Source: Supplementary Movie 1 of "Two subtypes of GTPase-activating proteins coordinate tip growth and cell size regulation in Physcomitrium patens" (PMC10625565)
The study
The authors ask how cell polarity is set up during tip growth, in which a cell elongates at one end. They tag, delete and overexpress proteins that switch off ROP GTPases (RopGAPs and the RenGAP PpREN) and examine the filamentous protonema tissue by live imaging and with biochemical assays.

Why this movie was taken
It is part of the basic description of where PpRopGAP1, one of six moss RopGAPs, is found in living cells. It shows a tip-growing caulonema cell (the faster-growing protonema cell type) with no mutation or drug treatment mentioned. PpRopGAP1 is fused to the fluorescent protein mNeonGreen (green); actin is labelled with Lifeact-mCherry (magenta). Left panel: green channel; middle: magenta channel; right: the two merged. Spinning-disk confocal images, one every 3 min, with the clock running from 0 to 216 min; played at 10 frames per second. Scale bar 10 µm.

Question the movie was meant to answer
Where are PpRopGAP1 and actin in a growing tip cell, and does either distribution change over time as the cell grows?

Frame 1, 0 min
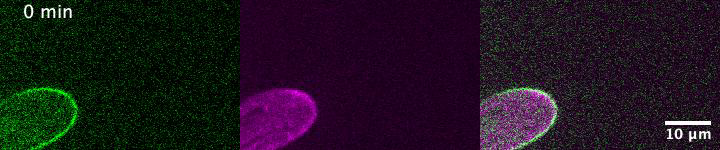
The apical cell of a moss caulonema filament extends by adding membrane and wall material only at its dome, so it must keep marking one patch of plasma membrane as the growth site. In tip-growing plant cells generally, ROP GTPases make that mark: in the GTP-bound form they act at the membrane to steer actin and exocytosis, and RopGAPs switch them off by speeding GTP hydrolysis. In moss, actin filaments often gather in a focus just beneath the apex and help guide secretion there. Whether a RopGAP sits on the active zone, where it could limit ROP activity from within, or on the flanks, where it could fence it in, bears on how the patch stays confined.

At the start, the cell already has a rounded dome, and PpRopGAP1-mNeonGreen is concentrated in a thin line along its edge, consistent with the plasma membrane. The line runs over the apex and continues down both flanks, with a weaker signal inside, probably a cytosolic pool. Lifeact-mCherry fills the cytoplasm and is somewhat stronger near the apical cortex, but no distinct actin focus can be resolved. One frame cannot show growth; if the cell is elongating, the coming frames should show whether PpRopGAP1 stays with the advancing dome.

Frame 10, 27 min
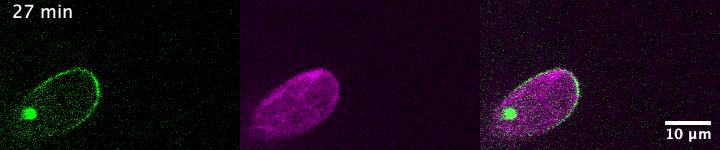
The cell is elongating by tip growth, and PpRopGAP1 stays at the plasma membrane of the dome as it moves forward. The apex advances about 7 µm in 27 min, and the dome axis swings roughly 30° toward one side; the older flanks shift only 1 to 2 µm, so pivoting of the whole cell explains little of this. Because new membrane is presumably being added there throughout, PpRopGAP1 must be continually recruited or delivered to the apex, or retained there, rather than left behind on older wall. Its line is clearer around the dome than on the rear flanks, but uneven focus could contribute, and the lower overall signal at 27 min looks like rescaled contrast rather than protein loss.

Lifeact-mCherry is slightly enriched beneath the cortex on the side toward which the cell is veering, perhaps linked to the turn, though still no compact focus.

A round, roughly 3 µm body enters view from 12 min and keeps about 15 to 17 µm behind the tip as the cell advances. It has no matching Lifeact signal. It is most likely an autofluorescent chloroplast rather than PpRopGAP1: caulonema chloroplasts are a few micrometres long and are kept out of the last 9 to 15 µm of the cell [PMC3476433].

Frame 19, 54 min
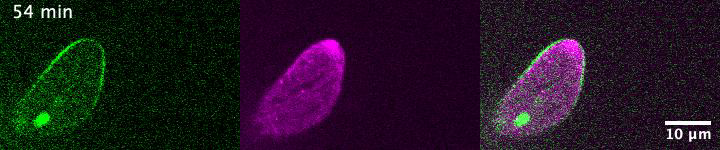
The cell gathers its actin at the growth site and extends along a new axis, with a narrower, more tapered dome. Lifeact-mCherry, only slightly enriched at 27 min, forms a broad cap under the shoulder facing the turn by 33 to 36 min, disperses at 39 min, and is back by 42 min, now centred on the apex and compact by 54 min. The tip advances about 6 to 7 µm, and its axis swings only about another 10° before settling. Actin probably focuses vesicle delivery there; in moss, such foci are reported to predict where the cell expands [PMC12235423]. Both could still follow an upstream shift in active ROP.

PpRopGAP1 keeps lining the dome without forming a matching internal cap, but its domain changes shape. From about 45 min its line thins at the extreme apex, to roughly a third of its strength on the shoulders by 51 to 54 min, directly above the actin cap. The cell outline stays sharp there, so focus alone is an unlikely cause. The growing point may carry less PpRopGAP1 than the membrane around it.

The bright body fades from view at 33 to 36 min, probably by leaving focus, returns at 39 min, and falls from about 15 to 21 µm behind the apex.

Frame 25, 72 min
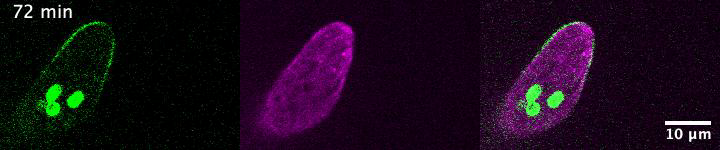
The cell keeps extending at about its earlier rate, roughly 4 µm in 18 min, even though its compact actin cap is not maintained. Lifeact-mCherry is at its brightest at 60 min, but the cap shrinks by 63 min. By 66 to 72 min only a diffuse cytoplasmic signal, with small cortical spots and streaks near the tip, remains. The focus probably disassembles and re-forms as filaments turn over, though it could have left the focal plane. Either way, growth does not visibly stall.

PpRopGAP1 stays strong on both shoulders but remains thin at the apex, at about a fifth to a half of shoulder strength throughout. The darker display in these frames may exaggerate the gap, but 57 min, before the change, already shows it. Because the thinning persists after the cap disperses, it does not simply mirror a dense actin mass beneath the membrane; fresh membrane poor in PpRopGAP1, or exclusion by another apical component, would also fit.

More bright bodies enter the imaged plane, reaching three plus a faint fourth, and they advance toward the tip. Their number, 3 to 4 µm oval shape and occasional dimmer centre support chloroplasts, whose autofluorescence would explain the signal, rather than PpRopGAP1 aggregates or a nuclear structure.

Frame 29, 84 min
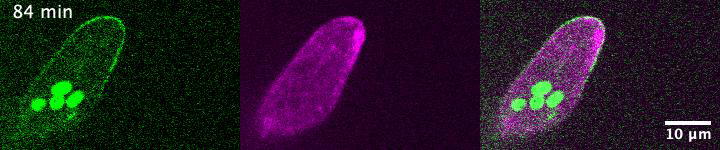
The cell rebuilds its actin focus off to one side, on the shoulder opposite the one it favoured at 36 min, and begins to turn back that way. Lifeact-mCherry gathers beneath this shoulder by 75 min, brightens through 78 to 81 min, and is a smaller, compact patch at 84 min. The tip advances about 2.5 to 3 µm in 12 min, close to the rate without a clear focus, while the dome axis swings about 10° toward the patch. Growth speed therefore does not visibly track focus strength; the actin may mainly bias where vesicles fuse, while something upstream, possibly active ROP, sets the axis. Focal drift is not ruled out for the return of the focus.

PpRopGAP1 does not collect into the actin patch. Its line has a distinct gap over the actin-rich shoulder at 75 min and is still thin there at 78 min; by 81 to 84 min it crosses that shoulder at about half its strength elsewhere. The thin zone thus lies at the emerging growth point, matching the actin and the direction of turning.

The four probable chloroplasts reshuffle, yet the foremost stays roughly 16 to 18 µm behind the tip, suggesting that the cell carries its organelles forward as it grows.

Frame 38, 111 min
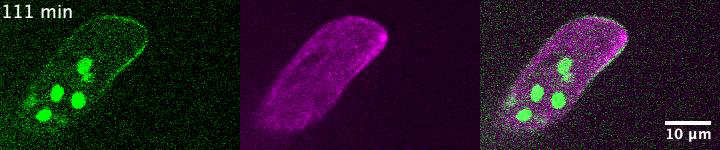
The cell keeps its actin focus at one site and bends its growth axis toward it, so the former leading shoulder is becoming the new apex. Lifeact-mCherry stays enriched there from 84 to 108 min, varying from a streak to a broad cap, then shrinks to a small spot at 111 min. The dome axis swings about 25° toward the focus, and the flank on the inside of the turn becomes concave. The tip advances about 5 µm in 27 min, somewhat slower than before. Off-centre secretion guided by actin would probably produce this bend, although an upstream shift in active ROP could move both.

PpRopGAP1 follows the turning dome as a membrane line extending onto the inner flank and does not condense into the actin focus. Its line over the growing point is mostly only 40 to 60% as strong as on either side, varying from frame to frame. Its domain is therefore broader than the focus and relatively poor at its centre.

The foremost probable chloroplast closes from about 17 to 12 µm behind the tip by 96 min, then drops back to 15 to 17 µm while others regroup behind, suggesting individual transport rather than bulk carriage.

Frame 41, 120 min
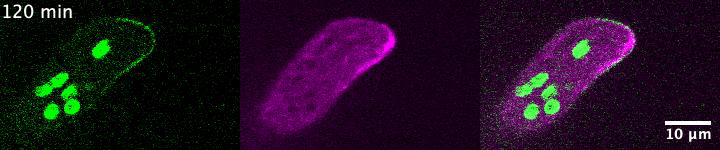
The cell keeps growing from the turned apex and spreads its actin from a spot into a band along the inner side of the bend. Lifeact-mCherry, a small apical spot at 111 min, extends well back along that flank at 114 min, then draws up by 120 min into a cap at the apex with a thin cortical tail. The tip gains about 1.5 to 2 µm in 9 min, so the rate barely changes. The flank band is probably filaments reorganizing along the cortex; no bulge forms there, so actin alone does not appear to set a new growth site.

PpRopGAP1 does not redistribute with the band. It still lines both shoulders and crosses the apex at roughly half their strength, so its thin centre persists at the turned tip. Its fainter rear line at 117 to 120 min fits contrast rescaling.

The foremost probable chloroplast moves about 5 µm, mostly after 114 min, closing to roughly 12 µm from the tip while others cluster behind, which supports individual transport. By 120 min, some of the bodies match dark gaps in Lifeact, as expected for organelles displacing cytoplasm.

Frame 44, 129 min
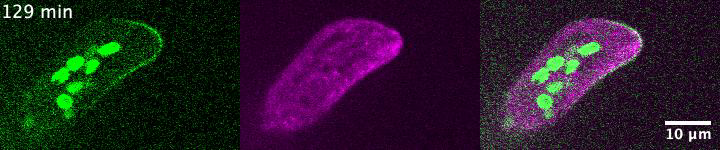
The cell keeps elongating while its actin focus loosens again, and the tip gains about 1.5 µm in 9 min, close to the previous pace. Lifeact-mCherry leaves the compact apical cap by 123 min, when small spots and streaks stand out in the cytoplasm, gathers as a band along the inner shoulder at 126 min, then fades to a modest patch near the apex at 129 min. The return of an inner-side band without a bulge fits filaments turning over along the cortex rather than a new growth site.

PpRopGAP1 fills in over the apex as the cap loosens. Its apical line, less than half as strong as the shoulders at 123 min, runs unbroken at 126 to 129 min and reaches about 60 to 90% of their strength. Because this compares apex with shoulders in the same frame, the brighter background cannot explain it. The thin centre is therefore a changing state, not a fixed boundary; the coincidence with weaker actin is suggestive only.

The foremost probable chloroplast keeps 11 to 12 µm from the tip while the cluster behind moves forward and closes the gap. Shapes from round to elongated suggest lens-shaped chloroplasts tilting, supporting that identity.

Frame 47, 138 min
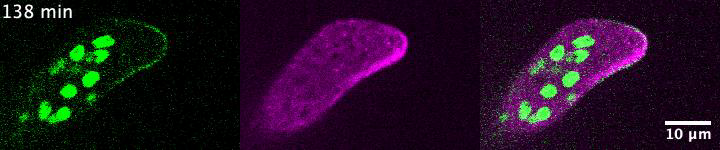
The cell repeats an actin rearrangement seen at 111 to 114 min, in which a compact apical focus gives way to a band along the inner side of the bend. Lifeact-mCherry is diffuse with faint internal streaks at 132 min, condenses into a small spot at the apex by 135 min, and by 138 min wraps the apex and runs far back along the concave flank. The tip gains only about 1 to 1.5 µm in 9 min and that flank does not bulge, so cortical actin there still does not open a second growth site. Two occurrences suggest a recurring reorganization, not yet a rhythm.

PpRopGAP1 neither condenses with the spot nor strengthens along the band; its thin line keeps following the dome and inner flank.

The foremost probable chloroplast drifts backward, widening its gap from about 11.5 to 14 µm, while more bodies appear toward the rear. This backward movement against growth supports individual transport. One Lifeact-dark gap at 135 min matches no chloroplast and may be a vacuole.

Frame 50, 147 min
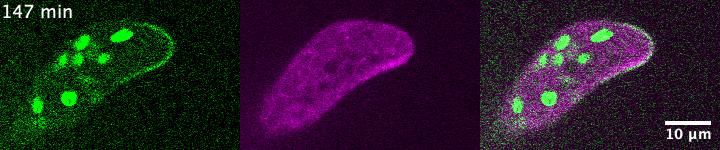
The cell keeps elongating at its steady pace, about 1.5 µm in 9 min, while its actin passes through another round of loosening and focusing. The Lifeact-mCherry band along the concave flank weakens by 141 min, gathers into a bright compact cap at the apex at 144 min, then fades there by 147 min to a modest band on the inner shoulder. Filaments probably keep turning over within a lasting growth zone, although 3 min sampling cannot separate turnover from focal drift. The inner flank again does not bulge.

PpRopGAP1 stays on the dome membrane throughout and does not gather into the cap. Its line looks strongest at 147 min, when actin is weak, but the background also rises, so this is not evidence of recruitment.

The foremost probable chloroplast reverses its backward drift, closing from about 14 to 11 µm from the tip by 141 min, then hovering at 11 to 12 µm. At 144 min a round one, dim at its centre, matches a Lifeact-dark gap, supporting an organelle that excludes cytoplasm.

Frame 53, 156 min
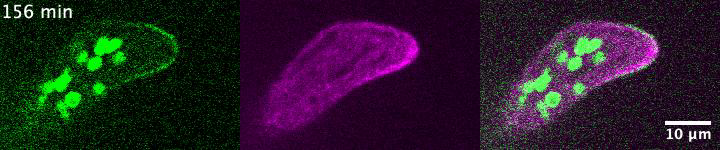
The cell reassembles its apical actin cap while continuing to grow, and long internal actin tracks become apparent behind it. Lifeact-mCherry is mostly diffuse with a thin apical rim at 150 min. By 153 min, lengthwise streaks lead toward the apex, and by 156 min a broad bright cap continues along the inner flank. The streaks probably represent actin in cytoplasmic strands; the elongated dark gaps between them may be vacuole lobes or organelles. The tip gains only about 1 µm in 9 min and the dome tapers, but that small dip in rate is within measurement error.

PpRopGAP1 still lines the dome and does not concentrate with the returning cap. Its faint line at 153 min coincides with a darker background, so contrast rescaling is likelier than protein loss.

The foremost probable chloroplast first holds near 11 µm, then falls back to about 13 µm as more crowd the rear. A ring-like one at 153 min is again consistent with a chloroplast.

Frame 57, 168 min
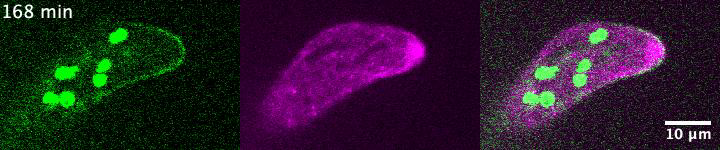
The cell takes its actin focus apart and rebuilds it quickly, while extending more slowly. The Lifeact-mCherry cap thins by 159 min to a rim along the apex and inner flank, condenses into a compact cap at 162 min, gives way to scattered cytoplasmic spots at 165 min, then returns at 168 min as a broad focus filling the tapered tip, about as large as the one at 162 min. Its return to the same apex suggests that the membrane site outlasts the filaments, although focal drift could contribute.

PpRopGAP1 lines the dome continuously at 165 min without the focus and at 168 min with it, so its apical level does not follow actin's from frame to frame.

The tip gains only about 1.5 µm in 12 min. With the preceding interval, this makes the small dip dismissed earlier look more like real slowing, unless the tip is tilting out of plane.

Fewer probable chloroplasts remain in view; the foremost lies about 14 to 15 µm back, after one apparently moves forward along the outer flank.

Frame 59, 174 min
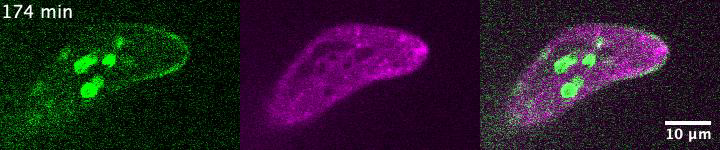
The cell lets its strong actin focus shrink while it goes on growing, so the site of growth again outlasts the accumulation of filaments. The broad Lifeact-mCherry cap at 168 min contracts to a compact apical spot by 171 min and is smaller and weaker at 174 min, when cortical spots stand out behind it. The stepwise shrinkage in place fits filament disassembly or dispersal, though focal drift remains possible. The tip gains about 1 µm in 6 min, close to its earlier pace, which weakens the case for real slowing made at 168 min.

PpRopGAP1 still lines the apex and both shoulders without shrinking toward the actin spot. Its line looks broader at 174 min, but the background has risen too, so recruitment cannot be inferred.

The foremost probable chloroplast edges forward to about 13 µm from the tip by 171 min, then largely disappears, probably out of focus. Several of those remaining at 174 min match Lifeact-dark gaps, strengthening their identification as organelles; gaps without a match may be vacuole or out-of-plane organelles.

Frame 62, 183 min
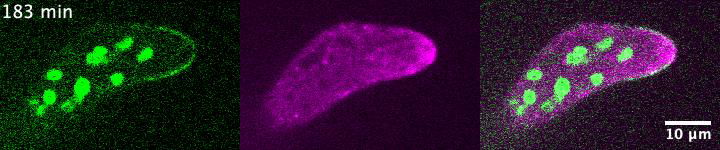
The cell keeps growing as its actin focus disperses and returns at the same apex. The small Lifeact-mCherry spot at 174 min spreads into a thin apical rim by 177 min and is weak at 180 min. At 183 min it is a broad, bright cap filling the dome, with a thinner band along the inner flank. The tip gains about 2 µm in 9 min, further weakening the case for slowing raised at 168 min. Filaments probably reassemble where the membrane site persists.

PpRopGAP1 lines both shoulders throughout, fading farther back, but its apical line weakens again, to about a third of shoulder strength at 177 min and just over half at 180 to 183 min. It does not condense when the cap returns. The drop at 177 min comes while actin is only a thin rim, so a dense cap is not needed for it.

Roughly ten probable chloroplasts are visible by 177 min, including some at the rear. So many appearing within 3 min suggests a focal shift, which could also affect the actin and PpRopGAP1 changes at that step. The foremost lie about 11 to 12 µm from the tip. A long Lifeact-dark gap along the outer side at 177 min is only partly matched by chloroplasts, so some of it is probably vacuole.

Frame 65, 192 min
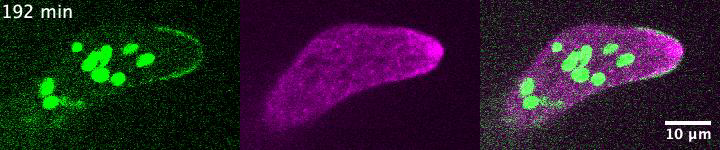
The cell takes its actin cap apart and rebuilds it within about 6 min while growth continues, again suggesting that the growth site outlasts the filaments. The broad Lifeact-mCherry cap narrows by 186 min to the extreme apex plus a band along the inner flank, with streaks in the cytoplasm behind. It is diffuse with a thin apical rim at 189 min, then strong at the same apex by 192 min. The tip gains about 1.5 µm in 9 min, in line with its usual pace.

PpRopGAP1 stays on the dome membrane, strongest on the shoulders within about 10 µm of the tip. Its line is only 40 to 50% as strong at the extreme apex throughout, with clear gaps at 186 and 192 min opposite focused actin. At 189 min, when actin is diffuse, the apex is still thin, so PpRopGAP1 does not recover with each dispersal of the cap.

The foremost probable chloroplast stays nearly still, so the advancing tip widens its gap from about 11 to 12.5 µm. Others draw into a mid-cell cluster, perhaps around the nucleus, which is unlabelled here.

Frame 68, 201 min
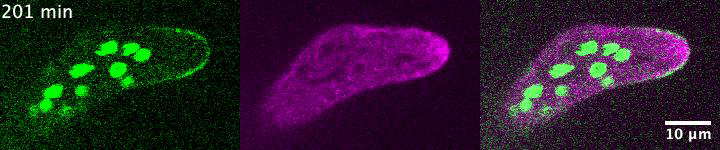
The cell loosens its actin cap again and keeps growing, its tip rounding slightly as the actin spreads. The Lifeact-mCherry cap shrinks by 195 min, becomes a thin rim over the apex and inner shoulder at 198 min, and is a modest apical patch at 201 min. The tip gains about 1.5 µm in 9 min, its usual pace. The blunter dome may mean that secretion is less tightly focused, though a small tilt or focal shift could look the same.

PpRopGAP1 begins to close its apical thinning. Its line over the apex is still only about half shoulder strength at 195 min, then runs continuously across it at 198 to 201 min, reaching about 70% before dipping again. A thin apex tends to accompany periods of strong actin, but 168 min, when both were strong at the apex, shows that the two are not rigidly linked.

The foremost probable chloroplast drifts slightly backward, widening its gap to about 15 µm. The mid-cell cluster loosens, so it gives little support to the earlier suggestion of a perinuclear group. Curved Lifeact-dark gaps there, and one nearer the tip, are only partly matched by chloroplasts and are probably partly vacuole.

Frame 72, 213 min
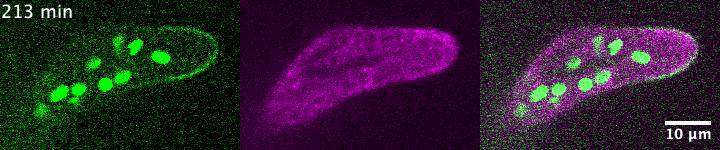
The cell keeps extending at its usual pace, about 2 µm in 12 min, without rebuilding a strong actin cap. The modest Lifeact-mCherry patch at 201 min is diffuse by 204 min, returns as a thin rim over the apex and both shoulders at 207 min, is a loose apical patch at 210 min, and is only a faint rim by 213 min. Weak or brief actin accumulation is apparently enough to sustain growth over this period, although a focus forming between frames or out of plane would be missed.

PpRopGAP1 lines the apex and both shoulders throughout, including beneath the actin rim at 207 min, so its broad domain persists whether actin is gathered or loose.

The foremost probable chloroplast closes from about 15 to 12.5 µm behind the tip. By 210 to 213 min, several others lie in a row along the inner flank, beside long Lifeact-dark gaps that chloroplasts mostly do not fill. This supports vacuole there, with organelles confined to the surrounding cytoplasm.

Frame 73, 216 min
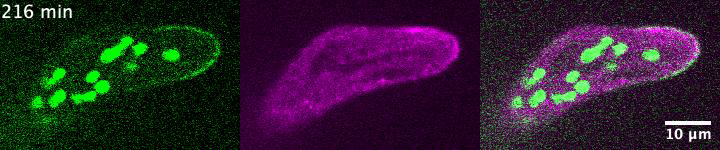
The cell ends the movie still growing, with its actin spread along the cortex rather than gathered in a focus. Lifeact-mCherry brightens from a faint rim into a clearer band over the apex and both shoulders, strongest on the outer one, where earlier bands mostly favoured the inner side. The dome does not swerve that way, and its advance of about 0.4 µm fits the usual pace.

PpRopGAP1 lines the apex and both shoulders, with no apical gap, without following the actin band. Over the whole movie, then, PpRopGAP1 holds a broad, persistent domain on the advancing dome, steadiest on the shoulders, while its level at the extreme apex thins and recovers over tens of minutes and actin gathers and disperses beneath it. That would place it to restrain ROP around the growing point and at times across it, but localization alone cannot show this activity.

The probable chloroplasts reshuffle quickly: the row along the inner flank breaks up, and the foremost closes to about 11 µm from the tip. Some may have entered from another focal plane. The long Lifeact-dark gaps ahead remain mostly unfilled, again suggesting vacuole.

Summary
This caulonema cell grows at one dome, which keeps its identity at the membrane while the actin beneath it is repeatedly reorganized. PpRopGAP1 lines the dome at 0 min and is still there at 216 min, after roughly 40 µm of tip displacement, so it must be renewed or retained as the membrane expands. The cell turns twice, in opposite directions. Actin sits slightly off-centre during the first swing (about 45°, mostly by 40 min), is centred by 42 to 60 min, then gathers on the opposite shoulder from 75 min as the axis swings back about 60° by 140 min. Later, actin alternates between compact caps (144, 168, 183, 192 min), bands along the inner flank (114, 138 min) and diffuse states (150, 165, 189, 213 min), without a visible stall in growth.

The pace is not constant: about 0.25 µm/min before 84 min, 0.13 between 147 and 168 min, then about 0.16. The older flanks shift only 1 to 2 µm early, so drift does not explain the slowing, though tilt might. Probable chloroplasts rearrange behind the tip.

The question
The movie answers it for location and largely for change over time. PpRopGAP1 occupies a broad plasma-membrane domain over the apex and shoulders, fading rearward, with weaker internal signal, and it moves with the dome. The shoulders stay labelled throughout, but the extreme apex changes: it carries about 80% of shoulder intensity at 0 to 30 min, a third at 45 to 78 min, under half at 81 to 123 min, about 80% again at 126 to 174 min, half at 177 to 198 min and three-quarters at 201 to 213 min. Another cell of the study, labelled with PpRopGAP1 and PpRopGEF4, also shows a weaker apex, at about 65%, so this is not peculiar to one cell. Actin is more variable, re-forming within minutes, with no regular period resolved at 3 min sampling. Absolute PpRopGAP1 amounts remain unresolved because contrast is apparently rescaled between frames. ROP activity was not imaged.

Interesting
First, actin caps disperse and return within about 6 min (162 to 168, 186 to 192 min) while growth continues. The growth site may outlast the filaments, or weak actin may suffice. I am moderately confident. In other moss cells the focus also wanders between the extreme tip and its side [PMC2684639]. Fast z-stacks with per-interval tip speed, then mild latrunculin B, would test this.

Second, PpRopGAP1 thins where growth and actin are focused, and at 75 min the gap lies on the shoulder toward which the cell is turning. The thinning is deeper in periods of strong actin but does not follow each cap, so a cause is not established. Newly inserted membrane may dilute the protein, or the apex may favour ROP activation: in moss, PpROP-GEF4 marks a small dome at the extreme apex [PMC6473103]. Confidence in the thinning is high, in its cause low. Imaging an active-ROP sensor, an exocyst marker, PpRopGAP1 and actin together through a turn would show which moves first; locally activating ROP would test cause.

Third, from about 96 min the foremost probable chloroplast mostly stays 11 to 16 µm behind the tip, moving both ways. This agrees with the 9 to 15 µm chloroplast-free zone reported for caulonema tips [PMC3476433]. The cell may keep its secretory zone clear using cytoskeletal transport, or vacuole may obstruct entry. I am confident of the spacing, less of the mechanism. Chlorophyll and vacuole imaging, with microtubule or kinesin disruption, would separate these.

